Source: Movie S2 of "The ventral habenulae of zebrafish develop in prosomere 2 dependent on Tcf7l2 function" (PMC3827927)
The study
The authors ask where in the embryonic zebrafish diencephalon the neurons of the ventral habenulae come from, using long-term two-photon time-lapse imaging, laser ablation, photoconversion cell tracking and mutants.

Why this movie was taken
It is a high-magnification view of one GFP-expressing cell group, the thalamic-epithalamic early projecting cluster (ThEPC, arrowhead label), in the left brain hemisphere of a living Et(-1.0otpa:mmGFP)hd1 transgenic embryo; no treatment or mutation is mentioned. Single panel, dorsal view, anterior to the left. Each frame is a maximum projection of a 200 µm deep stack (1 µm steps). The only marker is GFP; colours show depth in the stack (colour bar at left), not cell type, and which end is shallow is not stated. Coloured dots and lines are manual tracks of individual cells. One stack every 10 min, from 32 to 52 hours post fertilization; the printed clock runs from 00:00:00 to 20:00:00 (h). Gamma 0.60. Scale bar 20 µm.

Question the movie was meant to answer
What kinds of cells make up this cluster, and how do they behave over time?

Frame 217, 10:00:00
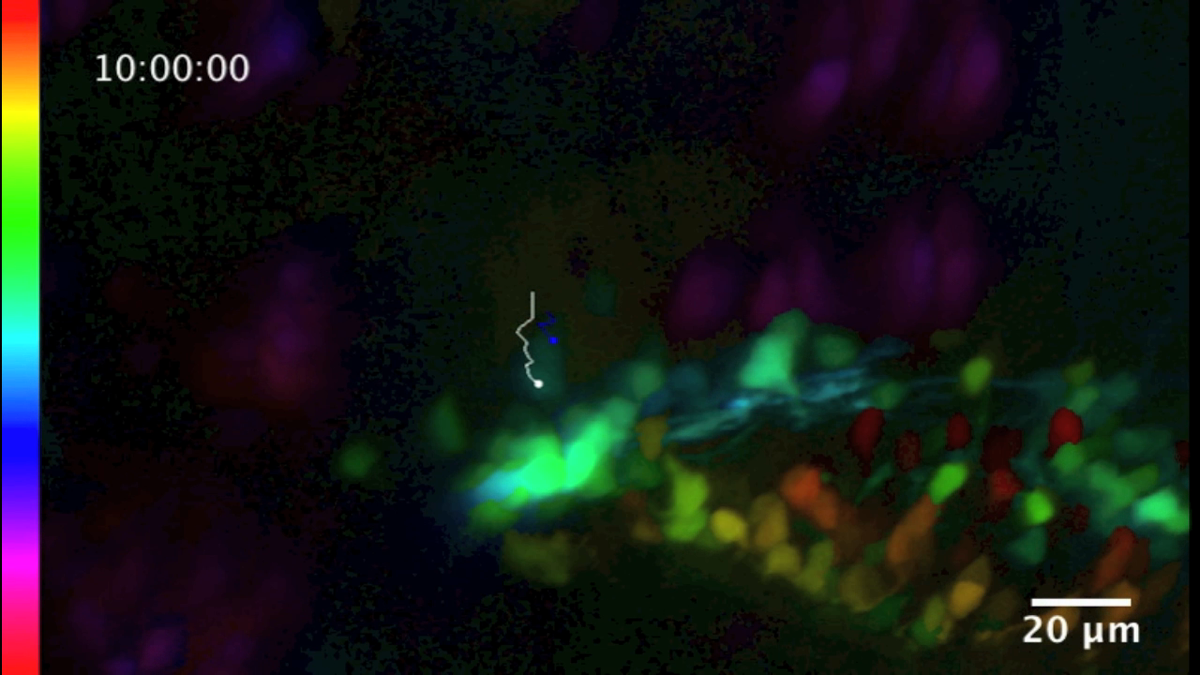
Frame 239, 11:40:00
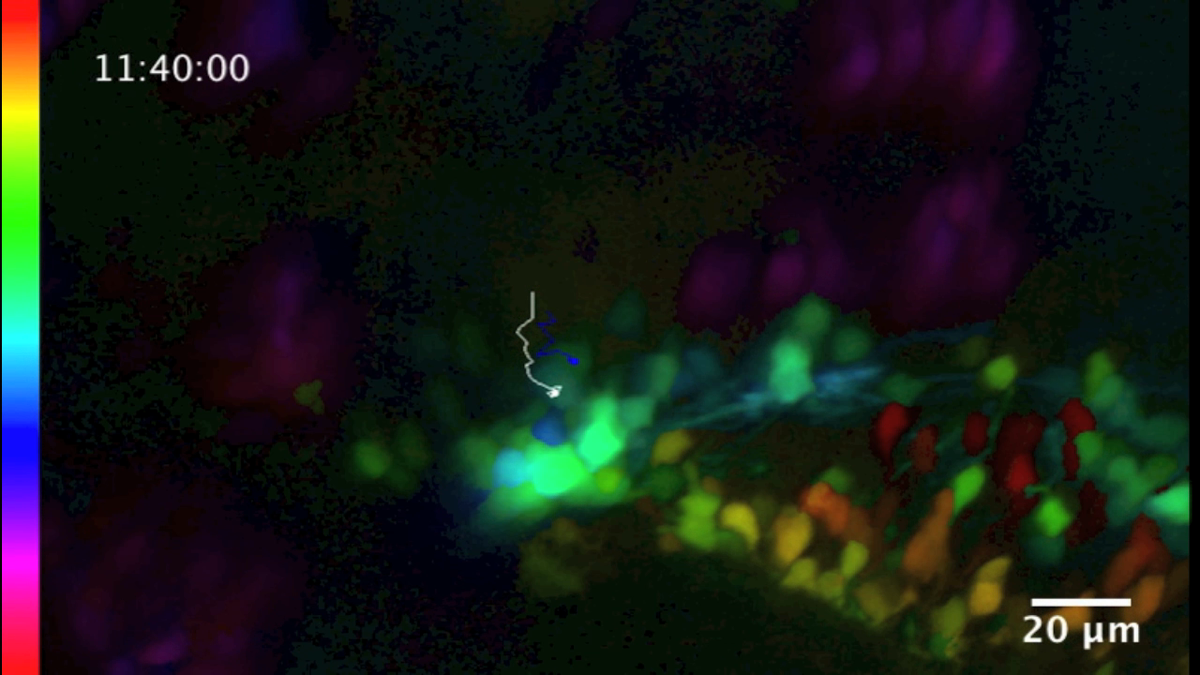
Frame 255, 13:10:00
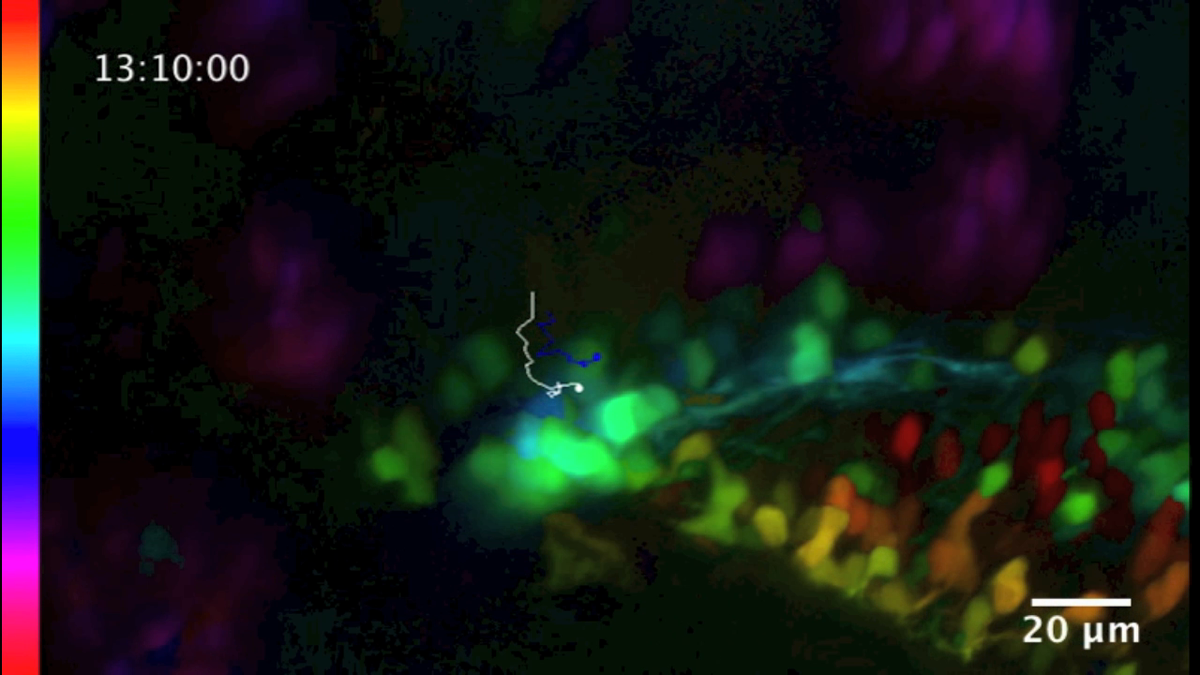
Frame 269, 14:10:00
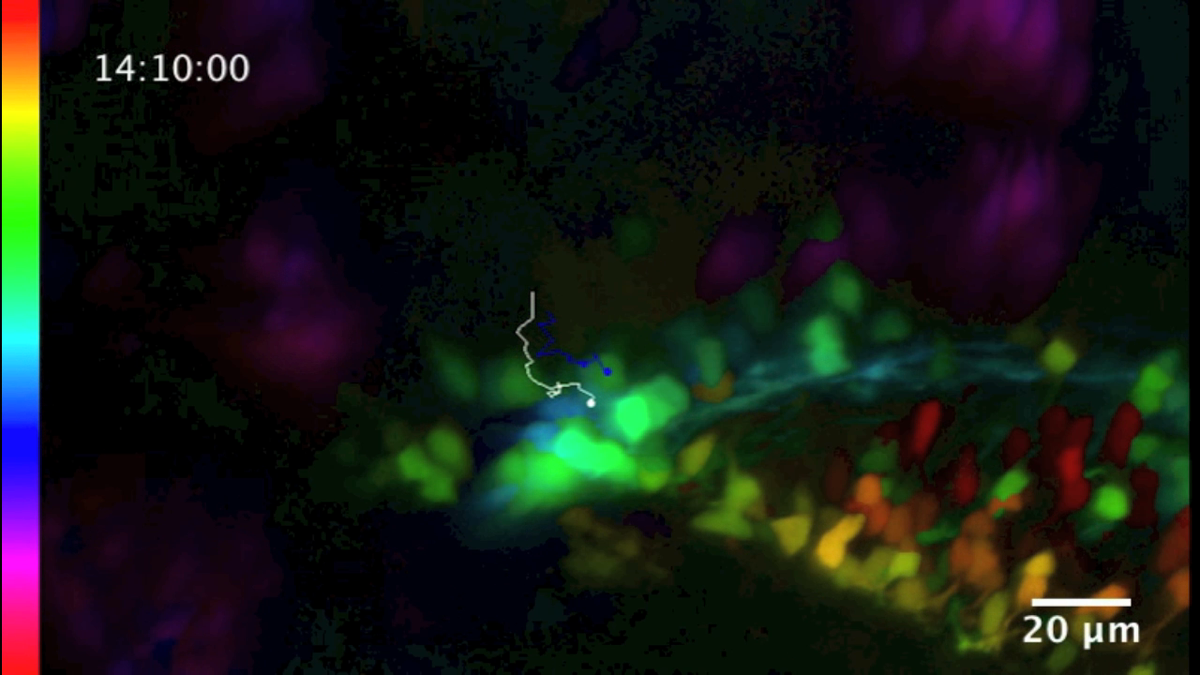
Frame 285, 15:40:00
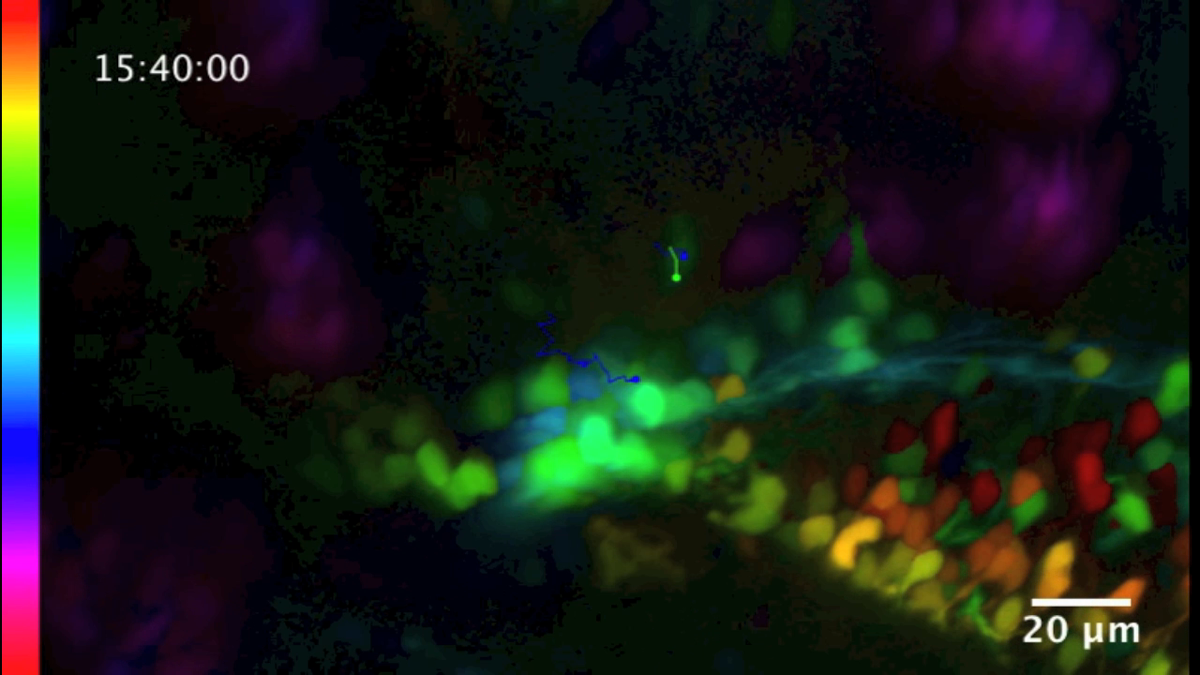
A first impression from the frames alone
An anterior band starts as a detached island, and the gap to the ThEPC then fills in. Seen: faint somata stand apart from the cluster by about 08:00-10:00. Several lie there by 12:30-14:00. From 15:40 a near-continuous band, roughly 40 µm long, reaches the cluster, with its brightest cells at the ThEPC end. Inference: an island that forms before the bridge does not fit simple outward spread from the ThEPC. It suggests local activation of the transgene, arrivals from elsewhere, or early emigrants followed by others. The band extends anteriorly from a cluster that may supply habenular neurons, so it could be a forming ventral habenular field. GFP alone cannot show this.

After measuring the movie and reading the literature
The detached island is the young dorsal habenula
In this one zebrafish embryo a few glowing cells appear apart from the bright thalamic cluster and grow into a band that seems to join it, but the band stays about 30 µm from the cluster in depth and is best explained as the left dorsal habenula switching on its GFP, which the paper describes.

No marker, raw stack or lineage label exists for the island, so its identity is inferred. What is seen is one island in one hemisphere of one embryo.

A single soma lights up about 25 µm ahead of the thalamic cluster (ThEPC) at about 39.3-39.8 hpf. It brightens about fivefold by frame 269 and neighbours light up around it. The projected gap falls from 16.5 µm at 10.9 h to 0.3 µm at 15.3 h, and the band reaches 37 µm late in the movie. The first reader's sequence, island first and bridge second, is therefore right.

Do the two groups really join? In all 5 frames tested, depth colour steps at the contact from 50-56 µm in the band to 86-101 µm at the edge of the ThEPC, within 4-8 µm of x. They overlap or touch in projection but not in depth. 

How does the gap close? New GFP cells appear on the cluster side of the founder. The founder moved +77 px by frame 281, against +61, +85 and +95 px for three tissue references, which makes it near-stationary; a fourth, anterior reference moved only +3 px. Some active convergence stays possible, and unlabelled cells are invisible.

What are the cells? In Movie S1, a second embryo, the left anterior cells have a tectum-like hue, unlike the ThEPC, in 6 of 6 measurements, appear detached, and grow into what the authors label left habenula. The right side is less clear: too few pixels early, ThEPC-like hue at frame 321, mixed at frame 341. Detachment is thus clear on 1 of 2 sides there.

The best explanation is the developing left dorsal habenula. The paper says GFP begins in dorsal habenular neurons at 43 hpf, about 40 µm from the ThEPC at 48 hpf, and that the two come to lie adjacent; Fig. 1 marks the dHb at this position, and Fig. 1b shows this very band unlabelled. Photoconverted thalamic cells end up latero-ventral (Fig. 3), and dbx1b lineage tracing gives dorsal, not ventral, neurons. The ventral-habenula guess is not supported; the doubt about outward spread from the ThEPC, and local activation, are.

Two details remain. GFP onset precedes the quoted 43 hpf here but not in Movie S1, and habenular HuC neurons exist by 36 hpf, so this is minor. And 1 of the 2 first detached cells met the ThEPC instead of the island, a single projected track. Neither is a finding.

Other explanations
1. Whole island is a forming ventral habenular field: about 4%. Against: depth step (5 of 5 frames); the paper puts vHb precursors in the ThEPC and finds on average 14 photoconverted latero-ventral cells at 4 dpf, n = 8. Not excluded by a marker here.
2. ThEPC emigrants spreading forward: about 4%. Against: the island precedes the bridge; 0 forward departures seen by eye, though a projection would miss some. A few ThEPC cells at the contact end cannot be excluded.
3. dHb cells that move in as GFP-positive migrants: about 3% for the main band. For: 1 of the 2 first cells does travel, but to the ThEPC.
4. Display, drift or noise making the island: under 1%. Drift is real and measured. The apparent merging, however, is a projection effect.
Within the dHb reading, active convergence of the founder towards the ThEPC (about 35%) remains open because drift references disagree.

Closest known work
PMC3827927 (source, opened): same line, same event, cells named dHb. Left over: gap time course and an onset near 39.5 hpf in one embryo.
PMC4164515 (opened, passages): dbx1b lineage gives dorsal but not ventral habenular neurons; different label, agrees with a separate dHb source.
PMC6677535 (opened, passages): left dHb neurogenesis from 28 hpf. Movie S1 also fills left before right (1025 against 406 px at f357; one embryo, unequal hemispheres possible).
PMC4194317 (opened, passages): dHb neurons produced earlier on the left; HuC:GFP asymmetric at 35-37 hpf, symmetric by 40 hpf.
PMC4936704 (opened, passages): HuC/D habenular neurons at 36 hpf, so GFP near 39 hpf is unsurprising.
Nothing substantial is left as new.

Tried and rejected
Apparent depth jump of the founder (about 75 to 55 µm): after background subtraction red/green is 0.26-0.33 with one value at 0.19, so I read it as dim-colour ambiguity on the green plateau of the bar, not movement in z; this is not proven. Raw displacement as active migration: mostly shared drift by 3 of 4 references. Onset before 43 hpf as a finding: Movie S1 shows it later (15:20-17:20 clock), so sensitivity or staging differ. A check failed on an import and was rerun as a check.

